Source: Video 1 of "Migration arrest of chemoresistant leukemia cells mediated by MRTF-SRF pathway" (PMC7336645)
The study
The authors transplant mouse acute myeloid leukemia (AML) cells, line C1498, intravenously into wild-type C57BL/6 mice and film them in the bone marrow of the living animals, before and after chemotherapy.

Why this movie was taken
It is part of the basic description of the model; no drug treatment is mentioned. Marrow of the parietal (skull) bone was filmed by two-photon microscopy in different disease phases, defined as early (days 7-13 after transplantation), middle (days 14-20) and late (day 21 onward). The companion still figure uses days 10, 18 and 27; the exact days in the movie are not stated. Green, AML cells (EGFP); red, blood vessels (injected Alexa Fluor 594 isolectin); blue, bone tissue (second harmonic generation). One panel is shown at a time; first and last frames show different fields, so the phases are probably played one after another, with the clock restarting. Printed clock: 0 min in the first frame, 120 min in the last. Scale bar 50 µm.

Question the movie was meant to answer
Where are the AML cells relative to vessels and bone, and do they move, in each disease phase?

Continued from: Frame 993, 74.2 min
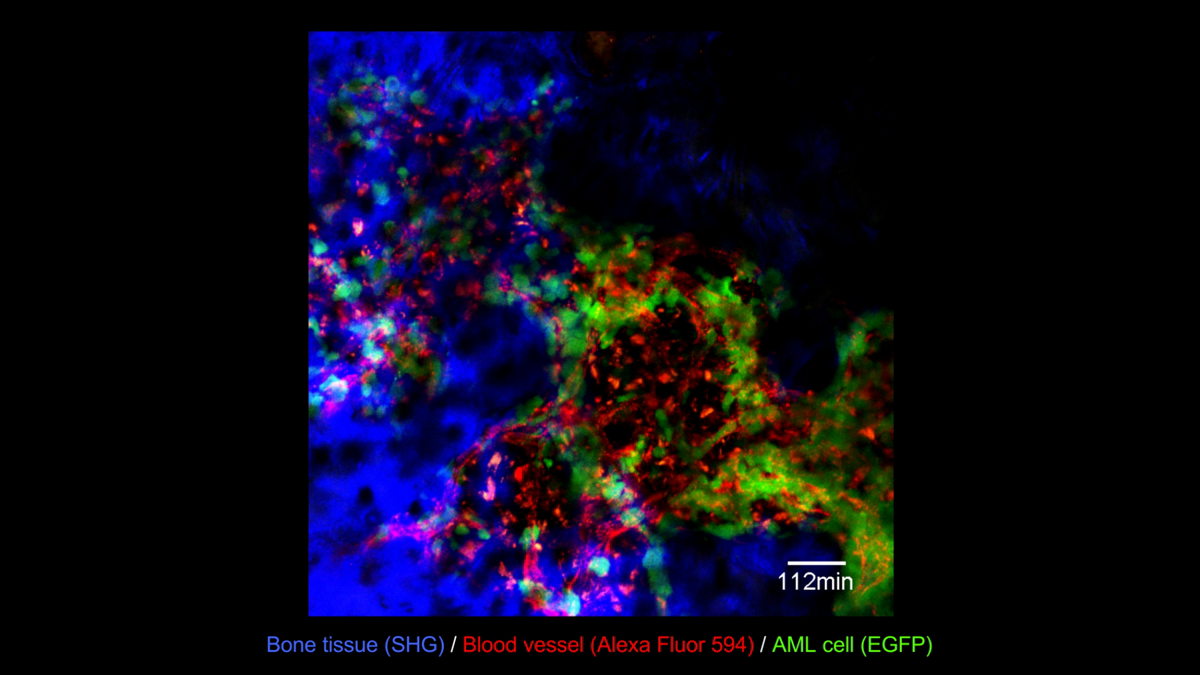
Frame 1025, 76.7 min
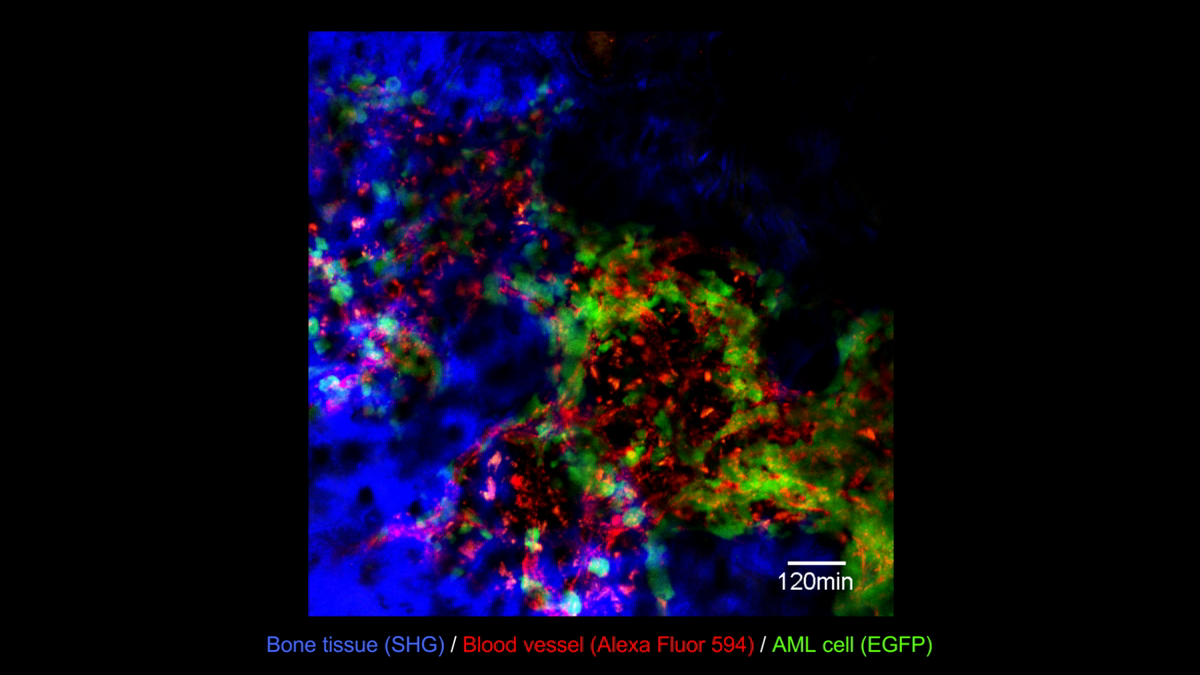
The AML cells end the two-hour day-18 recording still reshaping locally, within an infiltrate that has kept its layout but thickened. Between 112 and 120 min, the cell that had stood inside the far band merges back into it, while an elongated cell in the sparsely infiltrated central marrow broadens without leaving its site, and a rounded cell at the inner edge of the vessel band also stays until it blurs. Even cells outside the dense bands can therefore linger. Crowding alone does not explain slow travel; adhesion or local retention signals probably contribute.

The tapered strand along the far vessel shortens for a few minutes and re-extends by 120 min from a broad, persistent base. The small EGFP-positive body beneath the branching vessel dims by almost half after 114 min.

Since 0 min, EGFP has nearly doubled in the far band and risen by about a third in the bands above and below the central marrow, which itself stays sparse, while falling slightly in the bone pockets. Cells thus seem to gather at sites already occupied. Crawling in from nearby, or a small depth change, could supply them; no division is evident, so growth remains an inference from cell numbers.

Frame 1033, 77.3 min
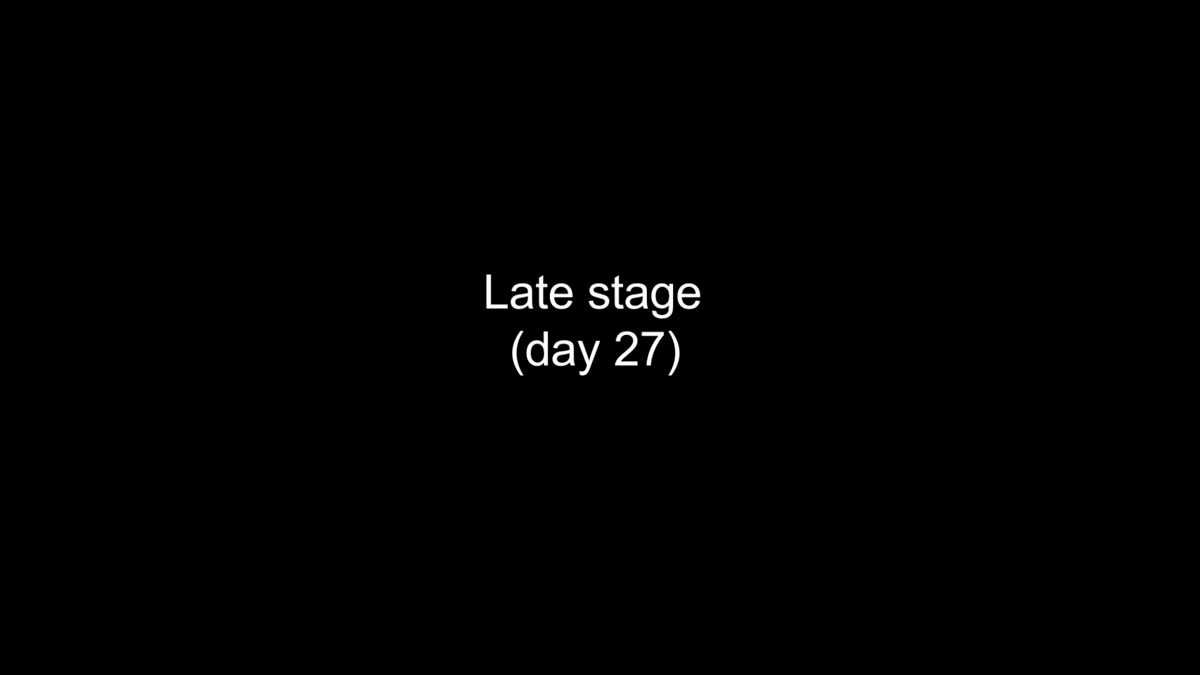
No living tissue is in view: a title card marks the jump to the late stage, day 27, so nothing can be concluded about the AML cells or vessels from their disappearance.

The day-18 marrow was last seen at 120 min with AML cells banded along bone and vessels, and sparsely infiltrated pockets between them. Nine more days allow many further divisions, so if growth continues unchecked those pockets should fill and the preference for vessels and bone should become hard to detect. In an MLL-AF9 mouse model, advancing disease also removes marrow vessels near bone and displaces normal haematopoiesis, while central vessels persist (PMC5766835); whether that happens here is not yet shown. Denser packing might further limit crawling, although cells also lingered in sparse areas at day 18. The next field is probably another site or animal, so only the general pattern can be compared.

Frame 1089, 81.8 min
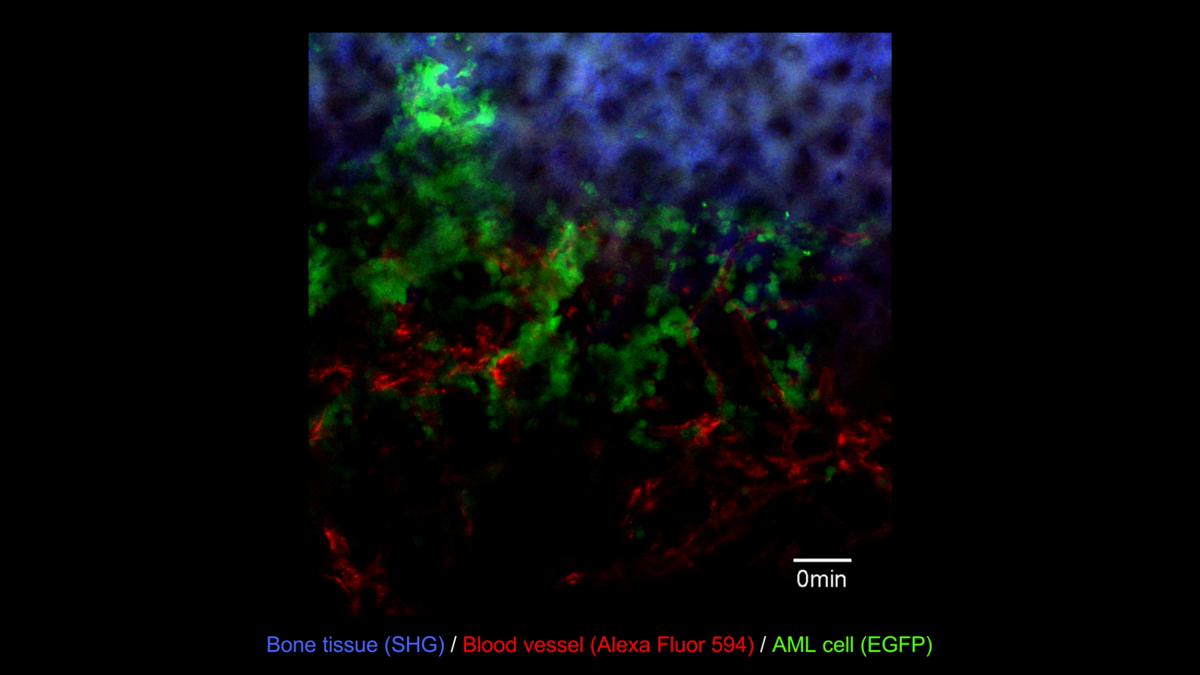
By day 27 the AML cells have merged into sheets in which single cells are hard to resolve, unlike the more separable cells at day 18. The infiltrate reaches roughly 200 µm from the bone margin into the cavity and surrounds several vessels, probably through continued division, though none is seen. An EGFP-bright mass about 80 µm across sits within the bone, perhaps filling a marrow pocket.

My prediction of a filled cavity is only partly met: rounded cells remain separate around the branching vessel near bone, and deeper marrow shows vessels with few AML cells. Spread may still be advancing from the bone side, but signal loss with depth could hide cells there.

Isolectin is broken into irregular pieces beside the dense sheets, while thin continuous vessels persist elsewhere. Compression or endothelial damage is possible, but oblique sectioning or lectin uptake would look similar. The clock restarts at 0 min, so motility cannot be judged yet.

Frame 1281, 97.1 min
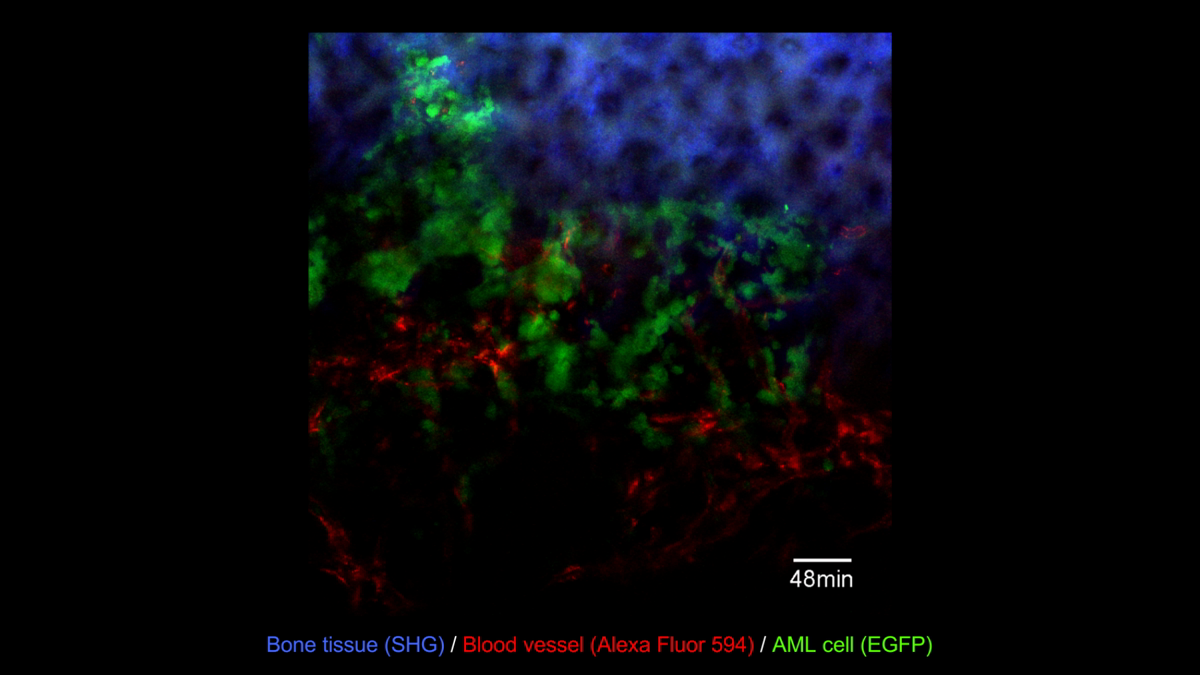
The AML cells at day 27 rearrange collectively but locally, while the main sheets and vessel layout hold over 48 min. A strand of cells running from near the bone to a lectin-bright vessel junction thins to a narrow neck by about 12 min, stays joined through 44 min, and has parted at 48 min. It leaves a compact mass roughly 45 µm across near the bone and separate clumps deeper, with few cells now touching the junction. Near the branching vessel, a loose, ring-like group becomes an oblique band, and rounded cells that were separate by the bone now blend into larger groups.

These slow changes fit neighbours crawling and exchanging contacts within packed tissue, with no long-distance travel evident. The whole tissue, bone and vessels together, slides about 6 µm toward the bone side, so cell positions have to be read against nearby vessels. Allowing for that slide, the bone texture matches as well as in the earlier recordings, which argues against a large depth change. The EGFP mass within bone also becomes patchier, partly because it nears the field edge. The irregular isolectin pieces stay in place relative to the bone, giving no sign of rapid vessel breakdown. No division is evident.

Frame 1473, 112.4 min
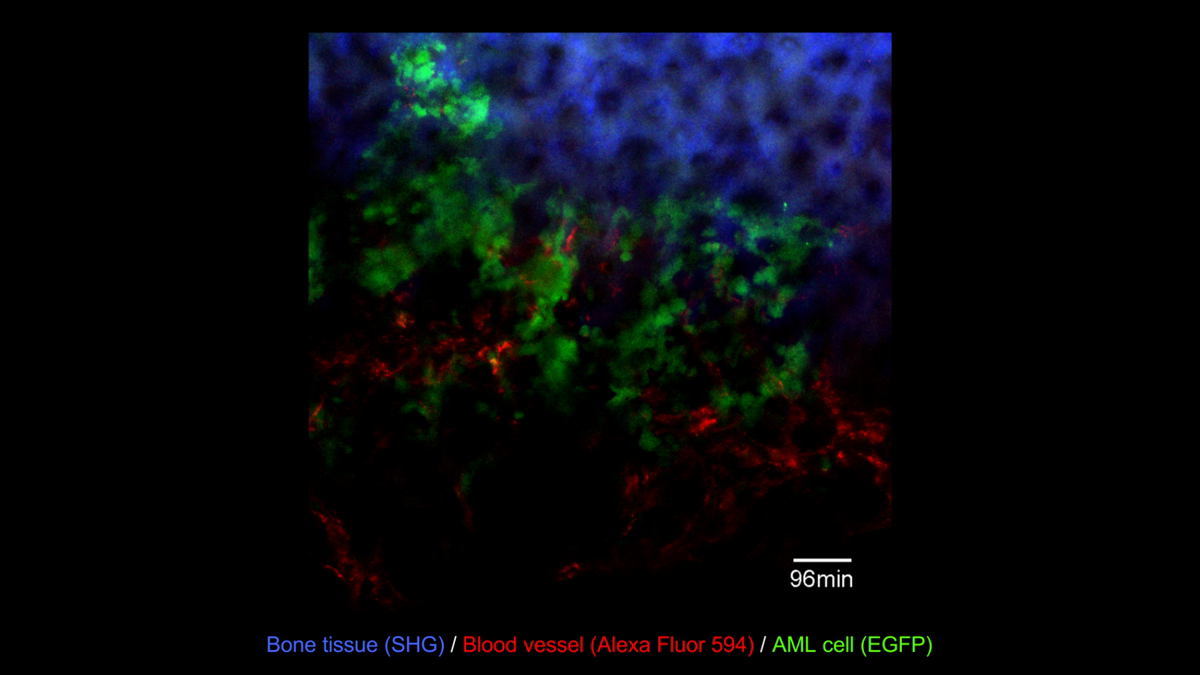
The AML cells at day 27 rebuild the broken strand, showing that its separation was temporary. At 48 min a gap of roughly 10-15 µm lay between the compact mass near bone and the deeper clumps. Cells touch across it and part again over the next half hour, bridge it by 80 min, loosen at 84 min, and are joined again from 88 min as the mass stretches toward the deeper marrow. This probably reflects neighbouring cells crawling short distances and remaking contacts, rather than growth, since no division is seen.

The clearest gain lies between the two thin vessels below the branch. At their deep end, cells that had lined each vessel spread toward one another and nearly close the gap by 96 min, with EGFP there more than doubling while the surrounding infiltrate stays level; dim cells also appear higher in the same space. Infiltration here thus extends from vessel walls into the tissue between them. Near the branching vessel, the oblique band loosens into a broader, patchier group, and rounded cells become distinct again by 88-96 min.

The thin vessels fade and the remaining isolectin becomes more punctate while the bone signal stays nearly level. Lectin uptake, bleaching or overlying cells could explain this; because brighter vessel pieces keep their positions, vessel destruction is not established.

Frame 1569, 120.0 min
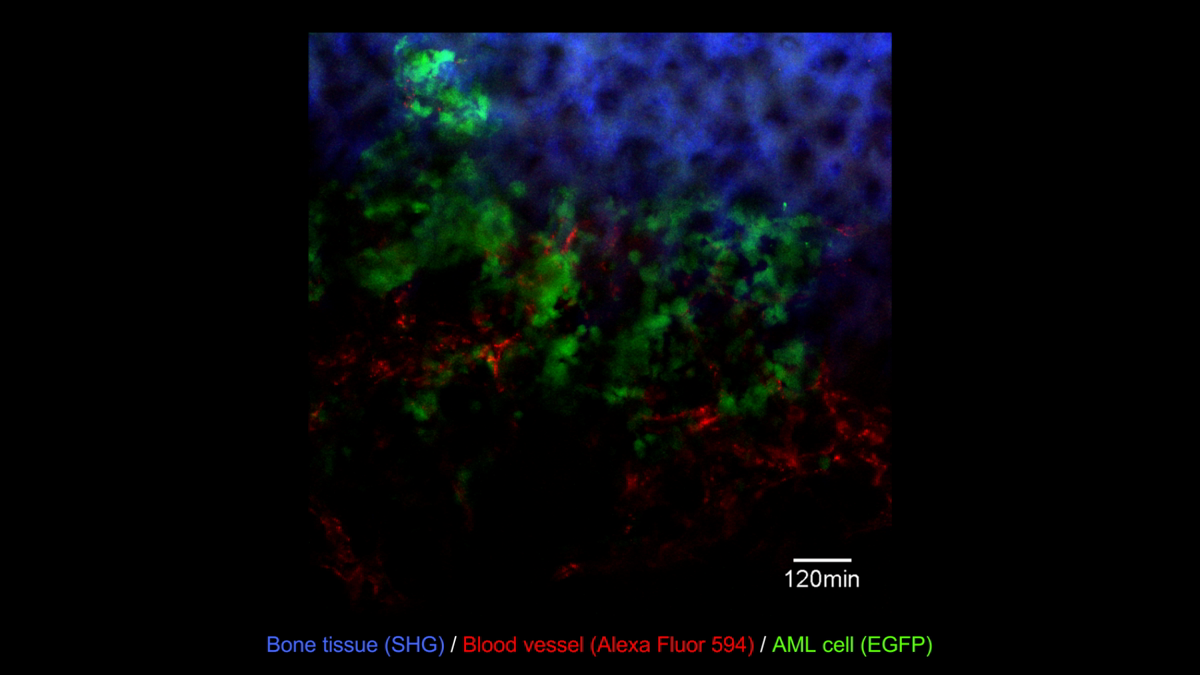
The AML cells at day 27 end the recording still remodelling locally: the rebuilt strand comes apart again, but at a deeper point. The cells that had bridged the first gap stay joined to the mass near bone, while the link between them and the deeper clump weakens until, by 120 min, a gap of about 10-15 µm separates them. Nearer the branching vessel, a process or stretched cell links a rounded cell to the oblique band at 112-116 min and is gone by 120 min, fitting actin-driven probing with weak cell-to-cell attachment. Two small rounded cells beside the deeper clump barely move, so motility remains uneven. The cells now filling the deep end between the two thin vessels hold there, so that local advance lasts.

As EGFP overlap fades at the lectin-bright junction, its branches look sharper and more continuous; overlying cells therefore probably explain part of the broken look of vessels beside the sheets.

Across the three fields, AML cells go from sparse and mostly near vessels to broad sheets spreading from bone, with deeper marrow still sparsely labelled. They remain active throughout, but a single cell could be followed over a long path only in the early phase, and no division was seen.

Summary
Skull marrow is a vessel-threaded, blood-forming tissue enclosed by bone. Transplanted C1498 cells reach it through blood, lodge and probably multiply there. Three fields were filmed, each with its own clock: day 10 (0-105 min), day 18 and day 27 (0-120 min each).

At day 10, about two dozen AML cells lie mostly on or near vessels around the bone border. They alternate between lingering and amoeboid crawling. One, followed at every step, covers about 85 µm at nearly 5 µm/min (30-48 min), and a cluster loosens between 99 and 105 min.

By day 18, well over a hundred cells form bands along bone and vessels, sparing central pockets. Over 120 min the bands hold their layout but thicken around the central marrow, and a strand of cells extends along a vessel by 20 min and persists.

By day 27, sheets reach roughly 200 µm from bone. A strand parts by 48 min, rejoins by 80-88 min and opens at a deeper point by 120 min, while cells fill the space at the deep end between two thin vessels.

No division was seen, so growth is inferred from cell numbers across different fields.

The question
The movie answers partly. Position is fairly clear: AML cells are mostly near vessels around the bone border early (first field, 0 min), banded along bone and vessels at day 18 (108 min), and in sheets spreading from bone at day 27 (120 min). By then, preference for vessels is hard to judge, and depth may hide deeper cells.

Cells move in every phase: crawling early (0-105 min), and mainly local reshaping later (day 18, 0-120 min; day 27, 0-120 min). Whether they slow is unresolved, because packing hides paths and each phase has one field. The day-27 tissue slides up to about 8 µm as a whole, and day 18 has a brief depth step at 110 min, so small shifts there need care. One plane cannot show which side of the vessel wall cells occupy.

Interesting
1. AML contacts are reversible. The early cluster loosens, and the day-27 strand breaks, reforms and opens elsewhere. This could mean weak cell-to-cell adhesion with continued crawling. Confidence is moderate, because one plane can miss contacts above or below. Test: track sparsely labelled cells in 3D stacks, with and without integrin blockade. In another AML model, CXCR4 blockade did not slow marrow AML cells (PMC6446728).

2. Infiltration advances from vessel-lined sites. At day 18, EGFP nearly doubles in one band over 120 min while the central marrow stays sparse; at day 27, it roughly triples between two thin vessels. Cells may crawl in along walls and then fill the space between, or divide unseen. Confidence is moderate at day 27, lower at day 18, where a depth change could add signal. Test: 3D imaging with a cell-cycle reporter and photoconverted cells.

3. AML cells occupy spaces within bone: elongated cells beside a vessel there at the first 0 min, and an EGFP-bright mass about 80 µm across at day 27. They may use existing vascular channels and marrow pockets, or leukemia may enlarge these by resorption. Confidence is moderate for location, low for remodelling. Test: repeat 3D bone imaging of the same site, with osteoclast labelling or inhibition.

